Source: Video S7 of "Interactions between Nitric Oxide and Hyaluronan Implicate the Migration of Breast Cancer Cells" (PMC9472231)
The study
The authors examine how nitric oxide reacts with hyaluronan (hyaluronic acid, HA), a polymer of the extracellular matrix, and test how the two affect attachment, intracellular nitric oxide and migration in triple-negative breast cancer cell lines.

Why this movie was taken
It is one of a set of wound healing assays on HCC1806 cells transfected with iNOS, an enzyme that makes nitric oxide, so no nitric oxide donor is listed. Cells were grown overnight in a two-well silicone insert, which was removed to leave a cell-free gap. Here the medium is serum-free with 500 µg/mL of 1000 kDa HA; companion movies show no HA, 100 and 1000 µg/mL. Single greyscale panel from an IncuCyte live-cell imager, no fluorescent marker; field 2.75 x 2.43 mm, scale bar 800 µm, imaged every 2 h, clock from 0 to 22 h.

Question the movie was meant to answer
With this dose of HA, does the gap between the two cell sheets change over time, and if so how?

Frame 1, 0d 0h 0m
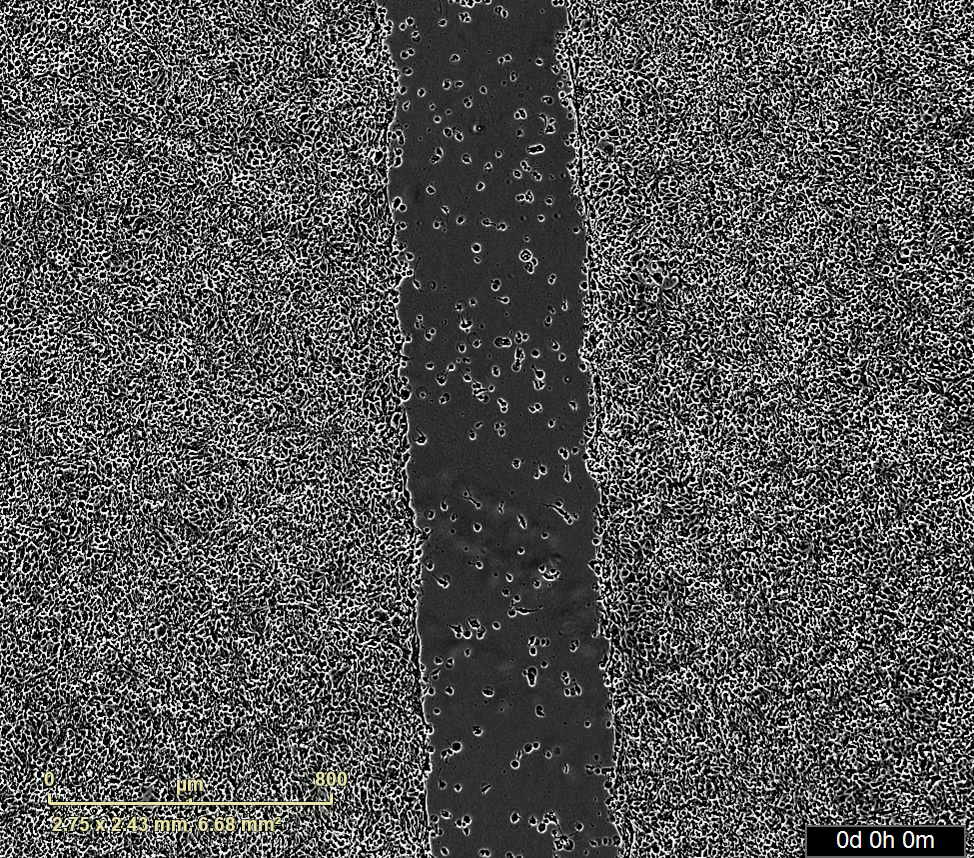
Two confluent sheets of HCC1806 breast cancer cells face each other across a cell-free strip about 500 µm wide, left when the silicone insert was lifted. In epithelial-type sheets like these, losing a neighbour on one side lets edge cells push actin-driven lamellipodia onto bare substrate, grip it through integrins and draw the cells behind them forward through cell-cell junctions. Division can add cells too, though serum-free medium should limit it. Transfected iNOS should supply nitric oxide from arginine inside the cells, where it can promote or restrain motility depending on dose. The 1000 kDa HA can bind CD44 and other receptors, may hinder adhesion as a hydrated polymer coat, and reacts with nitric oxide in the authors' chemistry. The movie tests whether the sheets advance under that combination; it reports neither nitric oxide nor receptor binding.

At 0 h the sheets are densely packed and their margins fairly straight, still moulded by the insert wall, with no broad lamellipodia resolved along them. Many single cells and small clusters are scattered in the gap, mostly rounded, a few with tapered processes that suggest attachment. They are probably cells dislodged with the insert or leaked beneath it, and survivors could help fill the gap independently of the sheets.

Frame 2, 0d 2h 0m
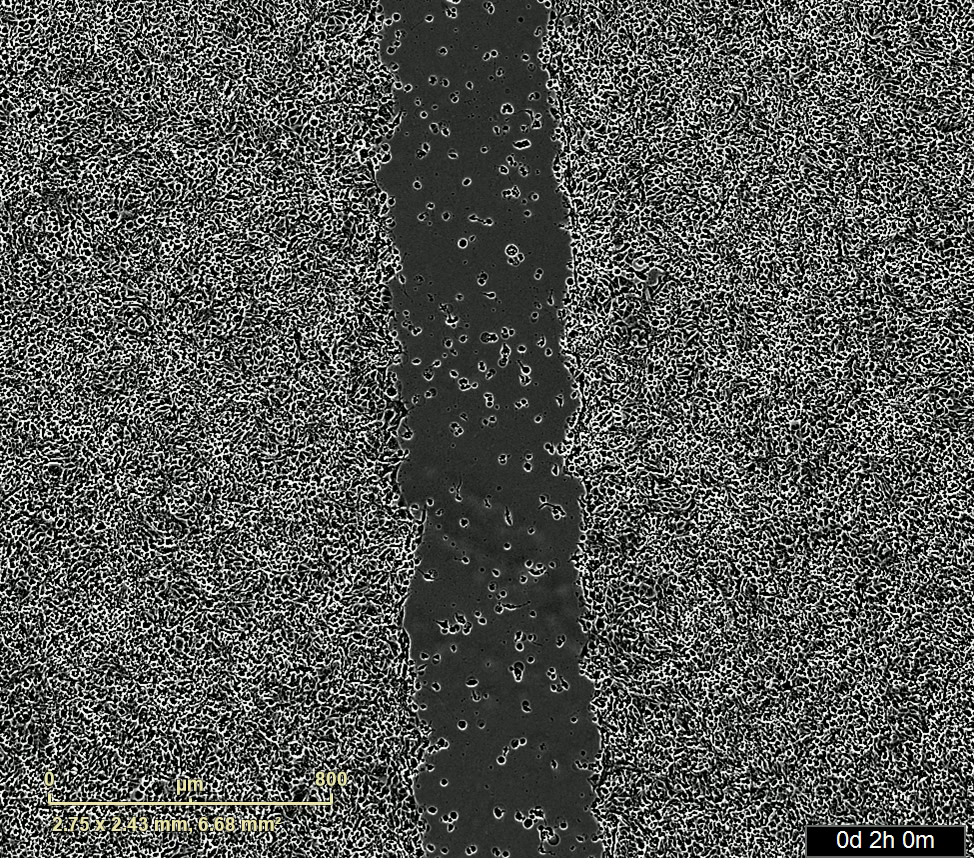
Both sheets have begun to move, but slowly and unevenly. Relative to the stranded cells, which all shift together because the field itself moved, one margin has advanced about 20 µm on average and up to 40 µm in places, while the opposite one has gained only about 10 µm and long stretches of it have barely moved. The gap is now mostly about 445-490 µm wide, a loss of some 30 µm. The straight, insert-moulded margins are becoming scalloped, as expected if some edge cells gain traction before their neighbours and pull locally on the sheet. A short lag while edge cells polarise and build new adhesions is common in other epithelial wounds, so this slow start need not reflect HA or nitric oxide. Two hours is also too short for division to explain much of the advance.

Most stranded cells stay rounded and keep their relative positions, so they seem held to the substrate but not spread. A few tapered ones have reoriented or shortened their processes, showing they are alive. HA might be limiting spreading, but damage or poor viability would look the same.

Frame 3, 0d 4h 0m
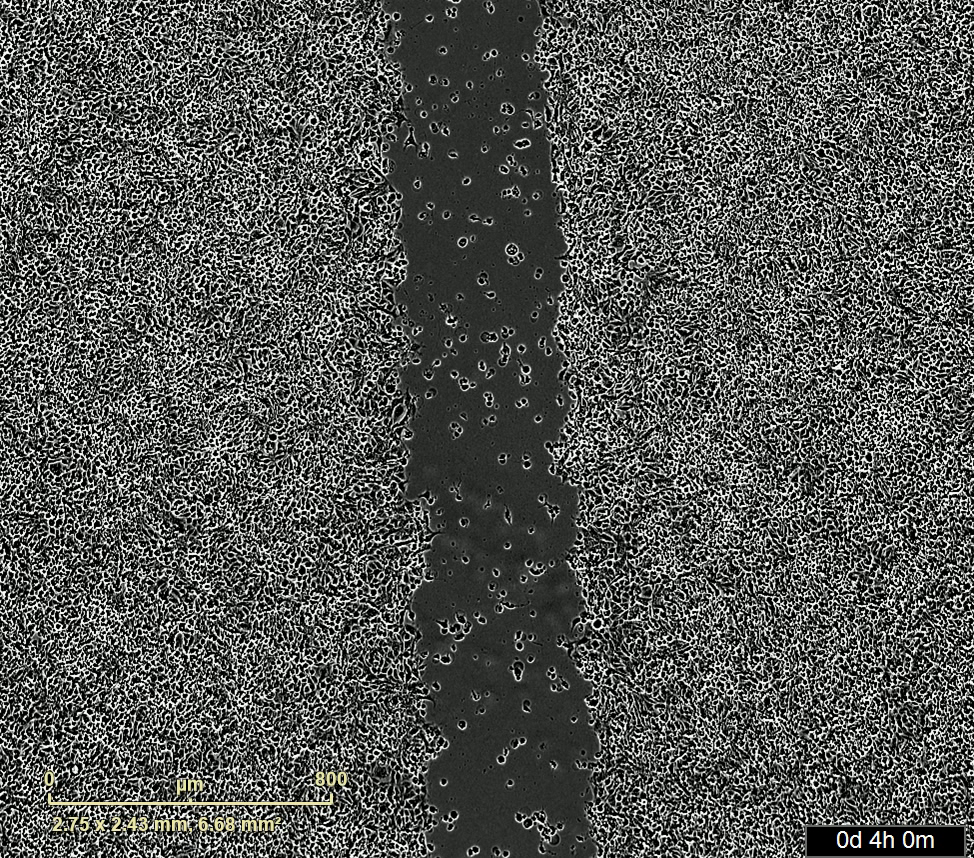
Both sheets are now advancing, so the early lag seems to be ending even with HA present. The stranded cells have kept their positions, which makes them a fixed reference. Against them, much of one margin has moved about 20-40 µm, and the upper half of the opposite margin about 20-30 µm, while its lower part has barely moved. The gap is now roughly 420-470 µm wide.

Several rows behind the faster margin, cells look larger and more distinctly outlined than at 2 h, and some are elongated. This fits edge cells crawling and pulling on followers, which relieves crowding so that they spread, though a focus change could exaggerate it. Spreading and migration probably drive the advance, since no burst of division is evident. The margin stays cohesive, with short lobes and few cells breaking away.

Most stranded cells remain rounded and stationary, so they contribute little to closure. Their failure to spread beside moving sheets makes a complete HA block on adhesion unlikely; poor viability or lack of neighbours could explain it.

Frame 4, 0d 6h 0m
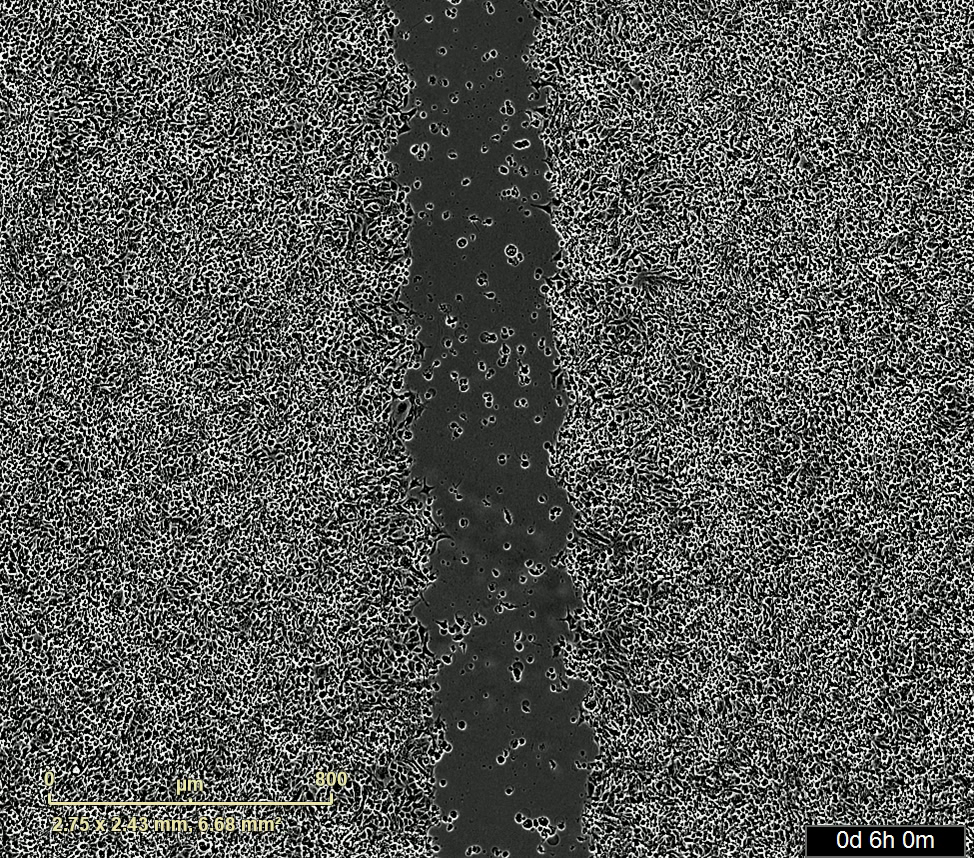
Both sheets are still closing the gap, at a pace similar to the previous interval. Against the stationary stranded cells, most of each margin has moved about 15-30 µm, leaving a gap of roughly 380-430 µm. The lag is over, and 500 µg/mL HA clearly permits collective migration, though this movie alone cannot show whether it slows it.

Edge cells are now changing shape: several on both margins have become star-shaped or tapered and extend pointed processes into the gap. They resemble the leader cells of other migrating sheets, where protrusion and integrin adhesion provide traction. Behind the formerly lagging lower margin, streaks of elongated cells point toward the gap, suggesting that followers are aligning with the pull as that stretch starts to move. Actin and adhesions are not labelled, so this mechanism is inferred.

Most stranded cells remain rounded and in place; the margins are starting to reach the nearest ones, so some apparent advance may be sheets merging with them.

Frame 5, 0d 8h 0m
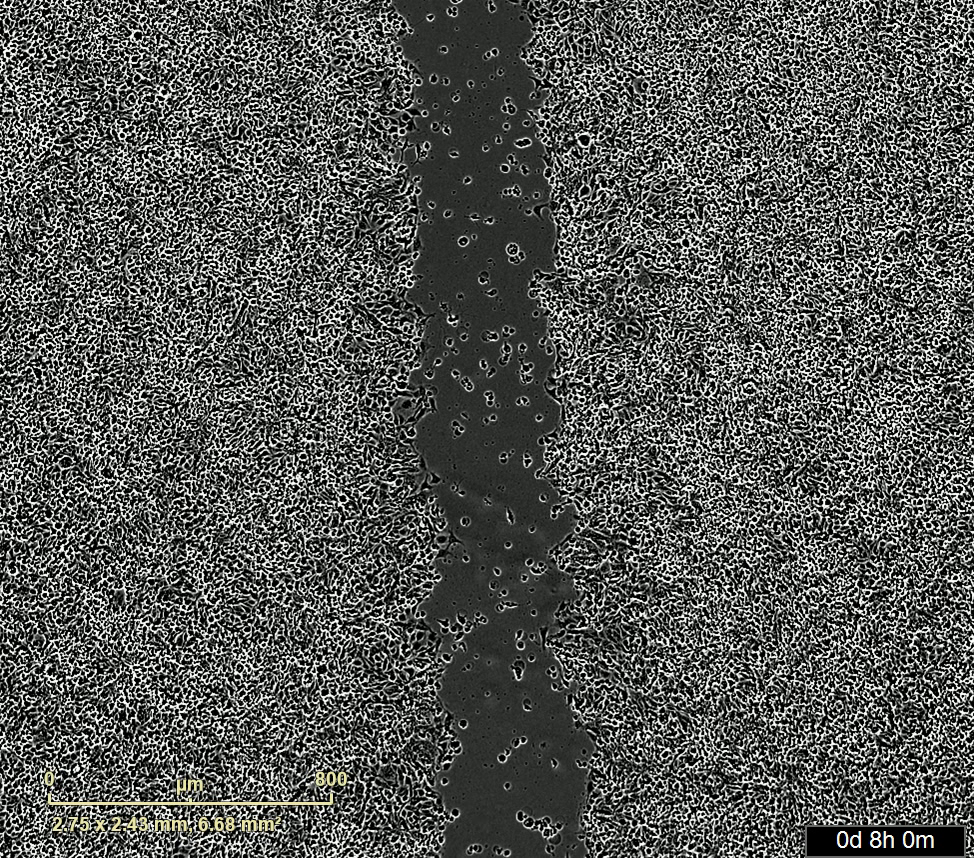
The sheets keep closing the gap at roughly the earlier pace, but local groups now lead more clearly. The stranded cells are almost stationary; against them most of each margin has gained about 15-40 µm, and the gap is now mostly 325-375 µm wide. One compact lobe on the formerly slower margin has pushed out about 40-50 µm while the stretch just above it barely moved.

On the opposite side, cells up to about 200 µm behind the edge have become larger, more loosely packed or elongated, and some streaks converge on pointed edge cells. This strengthens the idea that leaders' traction passes through junctions to followers, which spread as crowding eases. Smooth concave stretches between protruding cells suggest margins under tension, possibly from actin cables, though actin is unlabelled. One long edge process has shortened into a curved cell, so protrusions are remodelled rather than always leading to advance.

Most stranded cells remain round. Sustained migration in HA still cannot reveal its effect without the HA-free companion.

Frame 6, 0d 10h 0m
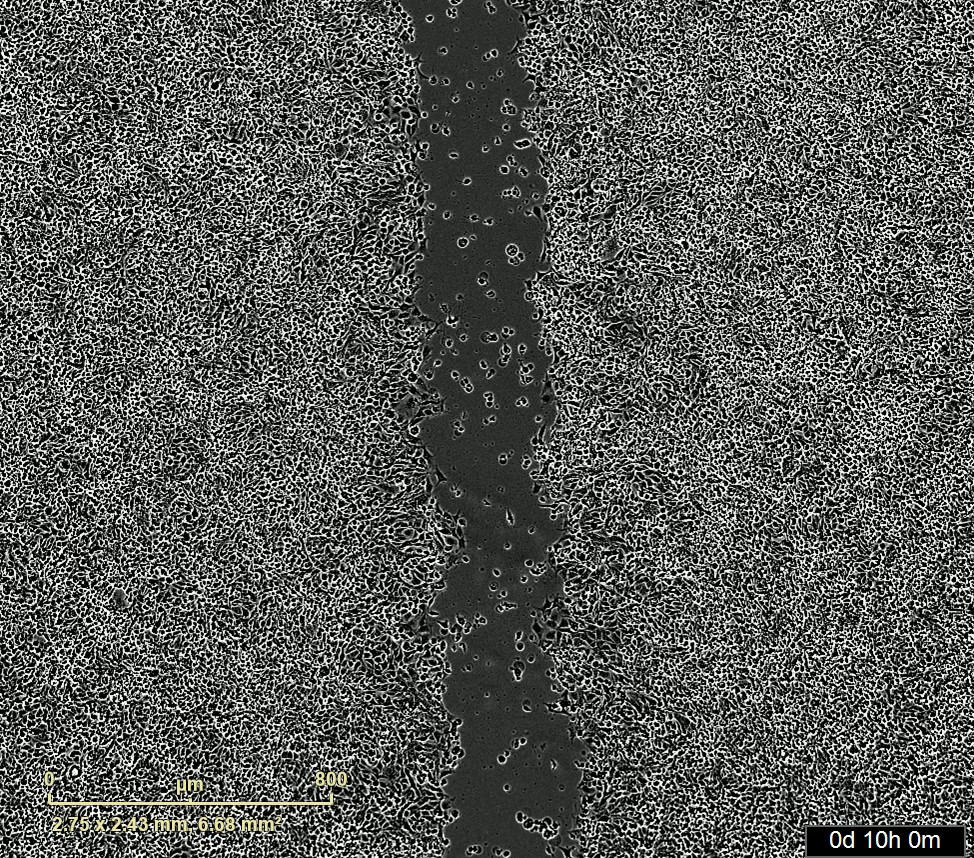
Both sheets keep closing the gap without slowing, so collective migration is sustained in 500 µg/mL HA. Measured against the stationary stranded cells, most stretches of each margin advanced about 15-45 µm, leaving a gap of roughly 270-340 µm, with the narrowest point near 250 µm. From about 500 µm at the start, that averages about 10 µm/h per side.

Some leaders persist: a star-shaped cell moved about 25 µm with its lobe and still sits at the tip. Others lag, as one broad, flat edge cell barely moved while its neighbours advanced. Behind both margins, the zone of larger, elongated cells now reaches about 200-300 µm in places, some in arcs rather than aligned with the gap. Tension and decompression are probably spreading rearward through junctions while followers also slide sideways, though neither force nor junctions are labelled.

One lobe has nearly reached a stranded cluster, which remains round.

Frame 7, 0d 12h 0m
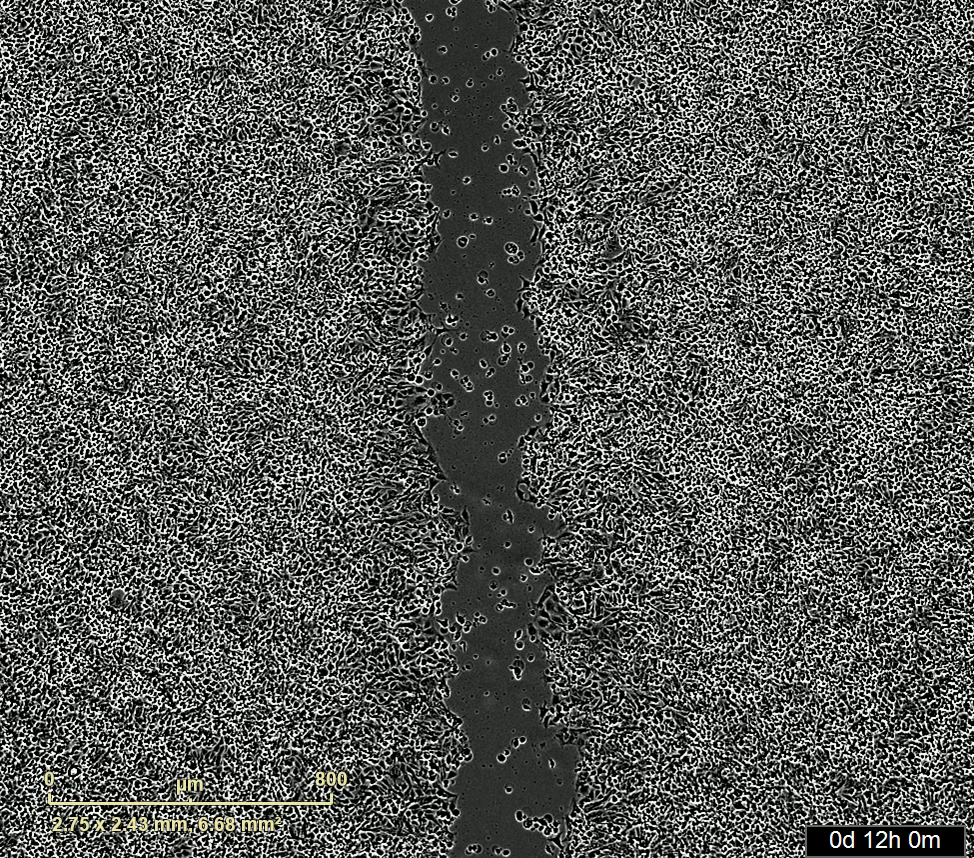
The sheets are still migrating collectively, at the same pace as before, about 10-11 µm/h per side. Against the stationary stranded cells, most stretches gained about 10-35 µm, while a few hardly moved. The gap is now mostly about 240-290 µm and narrows to about 190 µm. Just above that narrowest stretch, a compact lobe of the margin that lagged at first has advanced about 25-40 µm, cutting the gap there to about 215-230 µm.

Directly opposite that lobe, tapered cells that stuck out at 10 h have given way to a smooth, nearly straight edge that barely advanced. Edge cells stretched under tension, possibly with a shared actin cable, would look like this; pausing without a cable is also possible. Just above it, a broad, flat cell group with a long process has become a compact dark cluster about 30 µm further out, consistent with protrusion, grip and then contraction.

The lobe has now met a stranded round cell and moved up around it, so debris or loose cells do not block the sheet. Other stranded cells remain unspread, so closure still depends on the sheets.

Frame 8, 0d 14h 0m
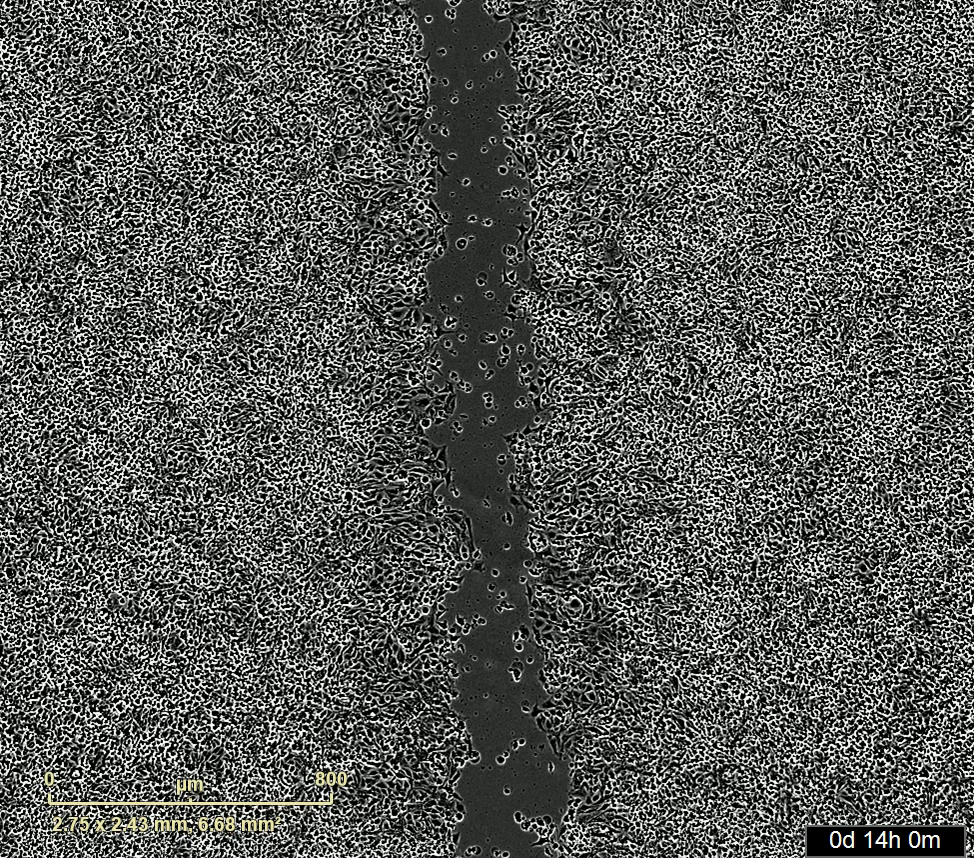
Both sheets keep migrating collectively, and this is a slightly quicker interval, about 12 µm/h per side. Against the stationary stranded cells, most stretches advanced about 15-45 µm, leaving a gap of roughly 185-240 µm, narrowest near 130-140 µm and still above 300 µm in the lowest recess. One of the larger gains came where the margin that lagged at first filled its notch below the leading lobe, probably because neighbours on both sides helped draw those cells forward.

Opposite that lobe, the smooth edge has moved out about 20-40 µm and carries tapered, spread cells again, so any cable-like tension there did not hold it back for long. Above the lobe, a pointed edge cell is now star-shaped and apparently separated from its sheet, roughly 40 µm further out. If so, it has outpulled its junctions, though a thin link could be unresolved. A long-processed cell on the other margin has hardly moved, showing that protrusion alone does not ensure advance.

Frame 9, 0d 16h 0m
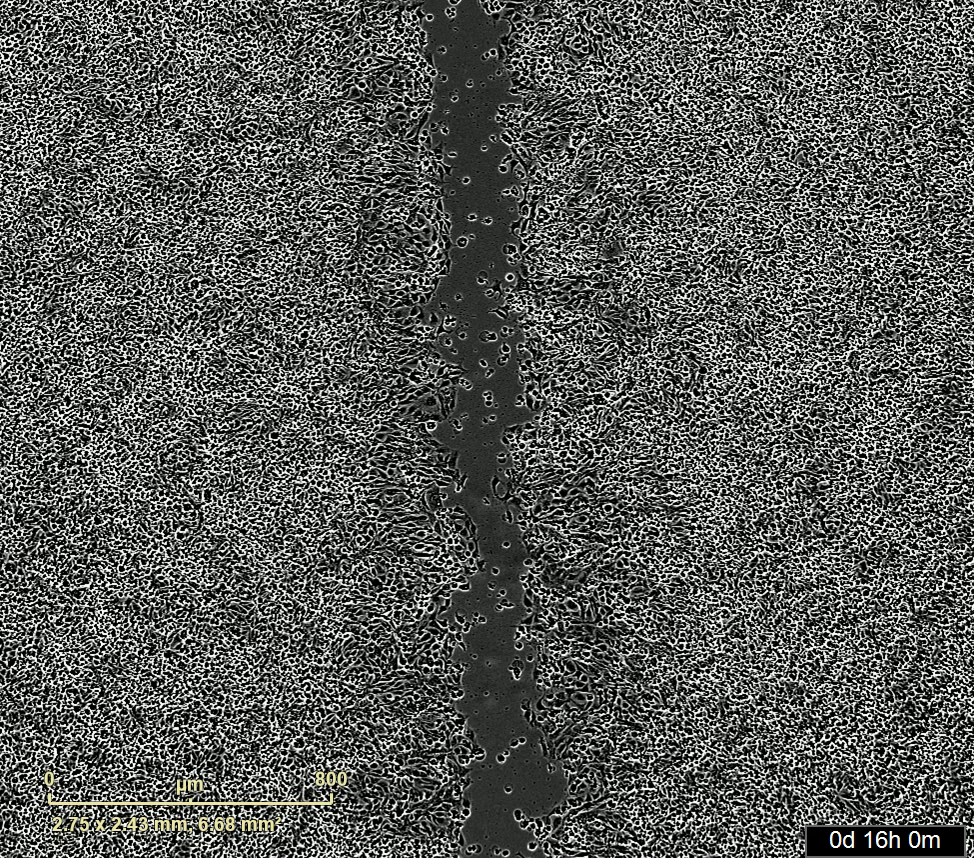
Both sheets are still migrating collectively, with no sign that 500 µg/mL HA is stopping them. Most stretches advanced about 10-35 µm, leaving a gap of roughly 155-200 µm, wider in the lowest recess. The stretch that was narrowest at 14 h gained little, but just above it thin, curved edge cells have reached out and cut the gap from about 155 µm to about 75-95 µm, while a recessed part of the same margin lower down gained about 40-50 µm, so local speeds still vary. Elsewhere, elongated followers converge on pointed edge cells that have entered a notch, consistent with leaders pulling neighbours through junctions.

The apparently separated star-shaped cell is no longer recognisable. A bright, round cell sits at its former position, and a tapered cell lies about 30-40 µm further into the gap. It may have rounded for mitosis or lost adhesion, or crawled on; two-hour sampling cannot decide. The curved, thin edge cells at the new constriction are on that same margin and enclose a small oval space, probably from uneven protrusion, though one broad, flat cell could look similar. Most stranded cells remain round.

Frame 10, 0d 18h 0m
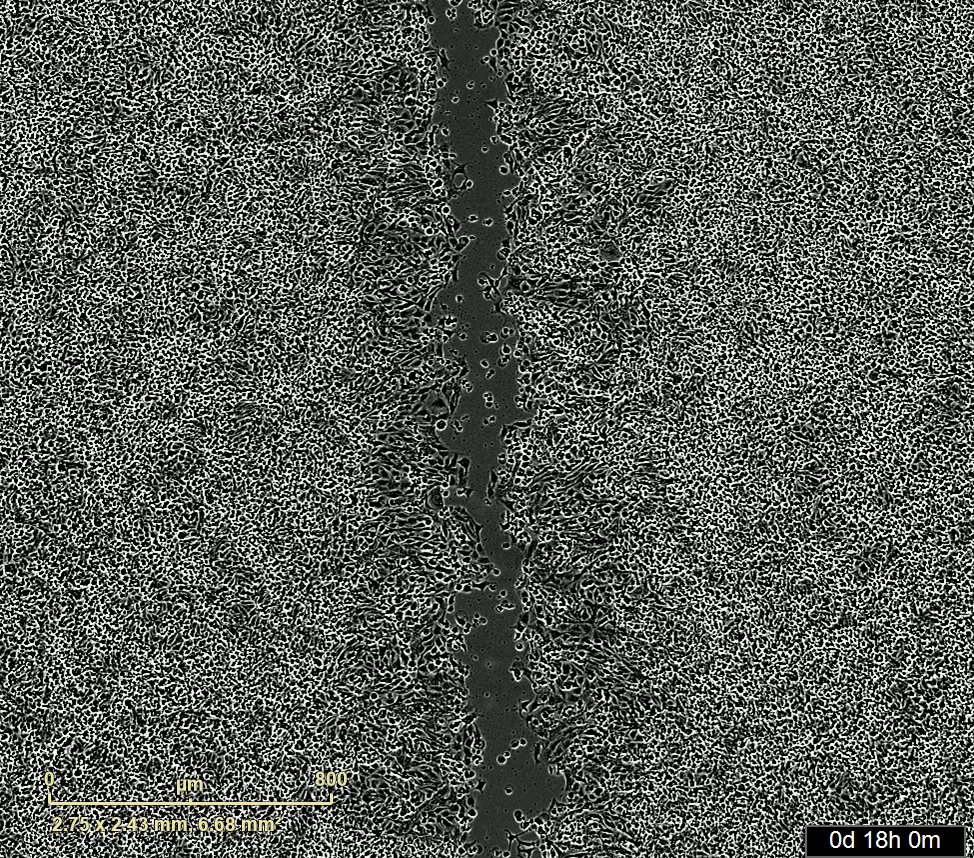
The sheets are still closing the gap by collective migration but have not visibly met. Against the stationary stranded cells, most moving stretches gained about 10-45 µm. The lowest recess narrowed too, by about 40 µm, mainly because the opposite margin and the recess's shoulders advanced while its deepest wall moved only about 10 µm. The gap is now mostly about 115-165 µm wide, still about 230-245 µm at that recess and roughly 60-80 µm at one constriction.

There, the oval space seen at 16 h has gone, replaced by a dark, spindle-shaped cell lying along the margin. A small enclosed space may have been filled, or a broad, flat cell may have contracted. A similar outlined oval, bordered by thin, pointed cells, has formed higher on the opposite margin beside a stranded round cell, so edge cells keep extending unevenly.

Near the site of the lost star-shaped cell, tapered cells now link the margin to a stranded cluster, and elongated followers line up behind them. This suggests leader traction passing through junctions, though the cluster's origin is uncertain. Migration clearly continues in HA; any partial slowing requires the HA-free comparison.

